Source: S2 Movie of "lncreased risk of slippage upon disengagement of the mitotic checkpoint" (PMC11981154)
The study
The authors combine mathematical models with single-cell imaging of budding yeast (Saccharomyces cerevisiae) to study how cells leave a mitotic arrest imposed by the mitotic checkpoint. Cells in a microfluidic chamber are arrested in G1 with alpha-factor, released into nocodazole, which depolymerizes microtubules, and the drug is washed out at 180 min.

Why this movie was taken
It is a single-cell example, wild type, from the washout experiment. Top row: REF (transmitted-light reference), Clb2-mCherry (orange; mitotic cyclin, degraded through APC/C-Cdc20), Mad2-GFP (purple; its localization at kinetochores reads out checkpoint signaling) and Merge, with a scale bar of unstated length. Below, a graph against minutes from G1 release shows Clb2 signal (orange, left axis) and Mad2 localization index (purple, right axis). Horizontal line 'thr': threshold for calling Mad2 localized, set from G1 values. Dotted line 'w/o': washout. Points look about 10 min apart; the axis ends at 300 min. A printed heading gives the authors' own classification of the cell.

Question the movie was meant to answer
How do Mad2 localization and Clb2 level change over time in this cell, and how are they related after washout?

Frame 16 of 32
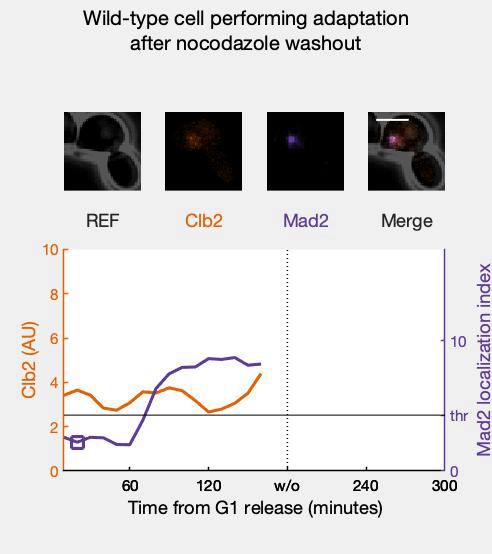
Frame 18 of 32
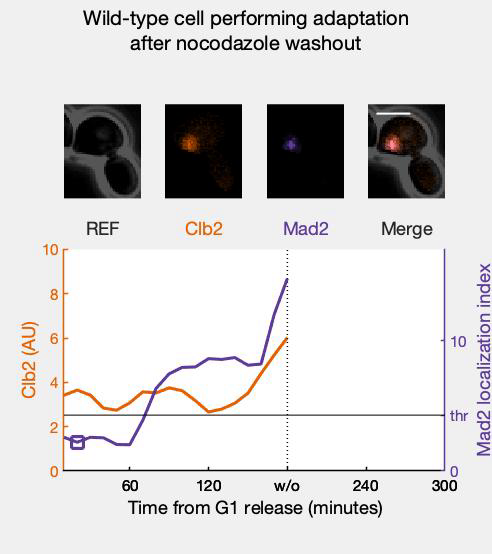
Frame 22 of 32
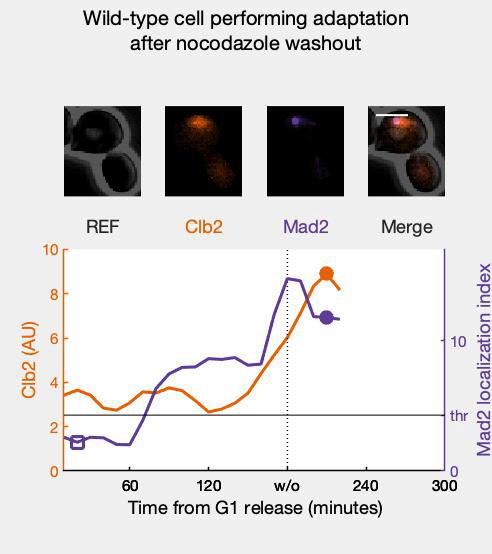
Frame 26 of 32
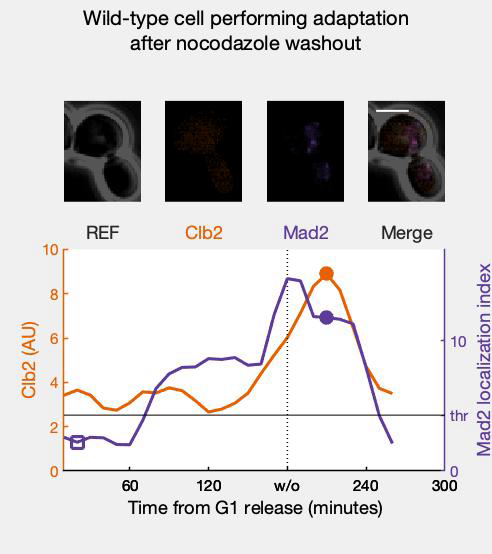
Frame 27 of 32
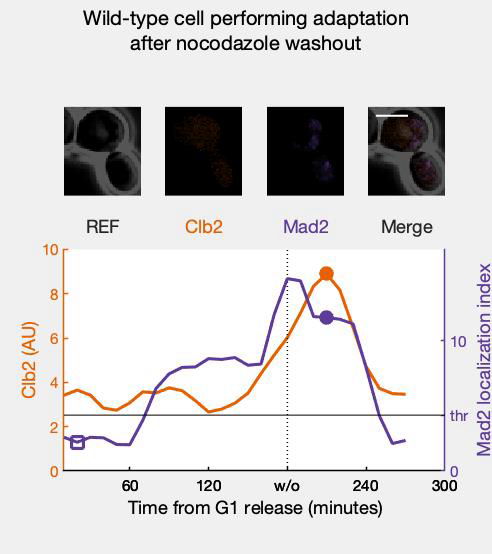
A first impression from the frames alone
Exit may be triggered by washout and partial silencing, although the threshold scores it as adaptation. Seen: Mad2's index falls from about 14.5 to 11.8 by 200 min, 20 min after washout. Clb2 then peaks at 210 min and falls, with Mad2 still more than twice threshold. My earlier summary records that the comparison cell that satisfies the checkpoint also peaks in Clb2 at 210 min. Established: checkpoint inhibition is graded with the number of signaling kinetochores, and adaptation in continuous drug needs no microtubule regrowth. Inference: if exit were purely adaptation, its timing need not follow washout. Peaking only 30 min after washout suggests that losing some kinetochore signal was enough, and that one binary threshold merges partial satisfaction with true adaptation. Coincidence in one cell, or spreading of Mad2 along a stretching nucleus, could also explain it.

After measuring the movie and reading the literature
Removing the drug triggers early escape, as reported
One yeast cell (1 of 1) starts leaving mitosis 30 minutes after the drug is removed while its checkpoint signal is still strong; the source paper's data show that exit follows drug removal in most cells, but the small fall in this cell's signal does not show that partial silencing was the trigger.

What is not shown comes first. The claim that partial loss of kinetochore signal triggered exit needs Mad2 at the focus to fall before Clb2 does. In this one cell (1 of 1) the displayed focus does not shrink or dim before the Clb2 peak, while the same measure clearly finds the loss in the satisfied cell. The display looks clipped, so this speaks against the claim without settling it.

A yeast cell held in mitosis by nocodazole can leave because its kinetochores attach and satisfy the checkpoint, or because it slips out while they still signal. The first reader proposed that this cell, labelled as adapting, was really released by drug removal and partial silencing.

The observation is confirmed. Mad2's index falls from 14.7 at washout to 11.9 at 210 min, when Clb2 peaks with Mad2 at 2.8 times threshold; the satisfied cell peaks at the same time with Mad2 below threshold. But the index had climbed from 8.5 to 14.7 in the last 20 min of drug, so it is still 1.41 times its earlier plateau. It is the maximum of a small filter on deconvolved projections, so the stretching nucleus at 200 min could lower it without Mad2 being lost. The paper's second adapting trace also shows little fall.

That exit follows washout is well supported, in wild-type cells in one medium and from figures read by eye. In constant drug about 2-5% of cells have slipped at this arrest length; after washout about 69 of 217 adapt within 30 min and about 199 of 217 begin losing Clb2 within an hour. When washout is moved from 180 to 240 min the median exit moves with it: 40 min (n = 217) and 42 min (n = 202) after washout, though the second set pools both exit classes. In this cell, nuclear signal enters the bud at 210 min with a focus still bright in the mother, suggesting a partly working spindle; that is inference.

All of this is the paper's thesis: its section heading says washout triggers adaptation, its model makes escape likelier as unattached kinetochores decrease, and Figs 3C and S3C already treat Mad2 and attachment as graded. What the reader calls partial satisfaction the authors call adaptation with few kinetochores left. Graded checkpoint strength is also known elsewhere.

Verdict: timing and Mad2 level seen; washout dependence supported but published; cause in this cell untested. What remains is a caution against reading partial silencing from the index alone. Unclipped Mad2 sums per cell before Clb2 falls would decide it.

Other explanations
1) Coincidental adaptation that would have happened in drug anyway. For: adaptation occurs in constant drug, and about half of cells do adapt by an arrest of 200 min. Against: low rate at this arrest length, the burst after washout, exit moving with washout time. About 10%.
2) Index drop from geometry: the index is the maximum of a small Laplacian-of-Gaussian filter on deconvolved maximum projections, sensitive to compactness as well as amount. For: nuclear signal stretches at 200 min exactly as the index falls; focus area and brightness do not fall. Against: clipped display, raw data unavailable. About 50% as main cause of the drop; compatible with the best explanation.
3) Full satisfaction with delayed Mad2 loss, i.e. a misclassified cell. For: Mad2 clears by 250-260 min. Against: bright focus for 30 min after the Clb2 peak, unlike S1. About 10%.
4) Clb2 peak made by dilution, focus or segmentation. Against: Clb2 falls in mother and bud to baseline within 40 min in curve and pixels. Under 3%.

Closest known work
Nearest: PMC11981154 (source, opened): same claim - washout favours exit with Mad2 still localized, and escape depends on remaining unattached kinetochores. It calls exit with at least one unattached kinetochore 'adaptation'; the first reader would call it partial satisfaction: a difference of words. Nothing is left as a new result; only a caution about the index and the unasked question of whether Mad2 falls in each cell before Clb2.
PMC7098889 (passages opened): HeLa slippage follows reduced kinetochore MAD2 and progressive SAC weakening in constant drug; same principle, no washout.
PMC7292645 (passages opened): yeast SAC performance depends on signalling strength and number of unattached kinetochores; same graded principle, by MELT mutants and benomyl.
PMC3305350 (abstract only): yeast slippage in nocodazole with SAC active, through Cdh1 in bub2 mutants; different mechanism.

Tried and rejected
Raw displayed focus before the Clb2 peak: no fall, but display appears clipped, so not decisive. First pixel summary used a loose box and was replaced. Curve extraction failed where lines overlap (Clb2 at 230-240 min; those points not used); values under markers are approximate. Population counts and survival values were read by eye from figures; the sum of my Fig 3C bars was not checked against source data. The S1/S2 coincidence at 210 min is not used as evidence: two chosen examples, 10 min sampling. Partial silencing lowered from 35% to 25% after the recheck, because the second adapting trace and the Mad2-time correlation (R = -0.23, early adapters have more Mad2) also do not favour it.

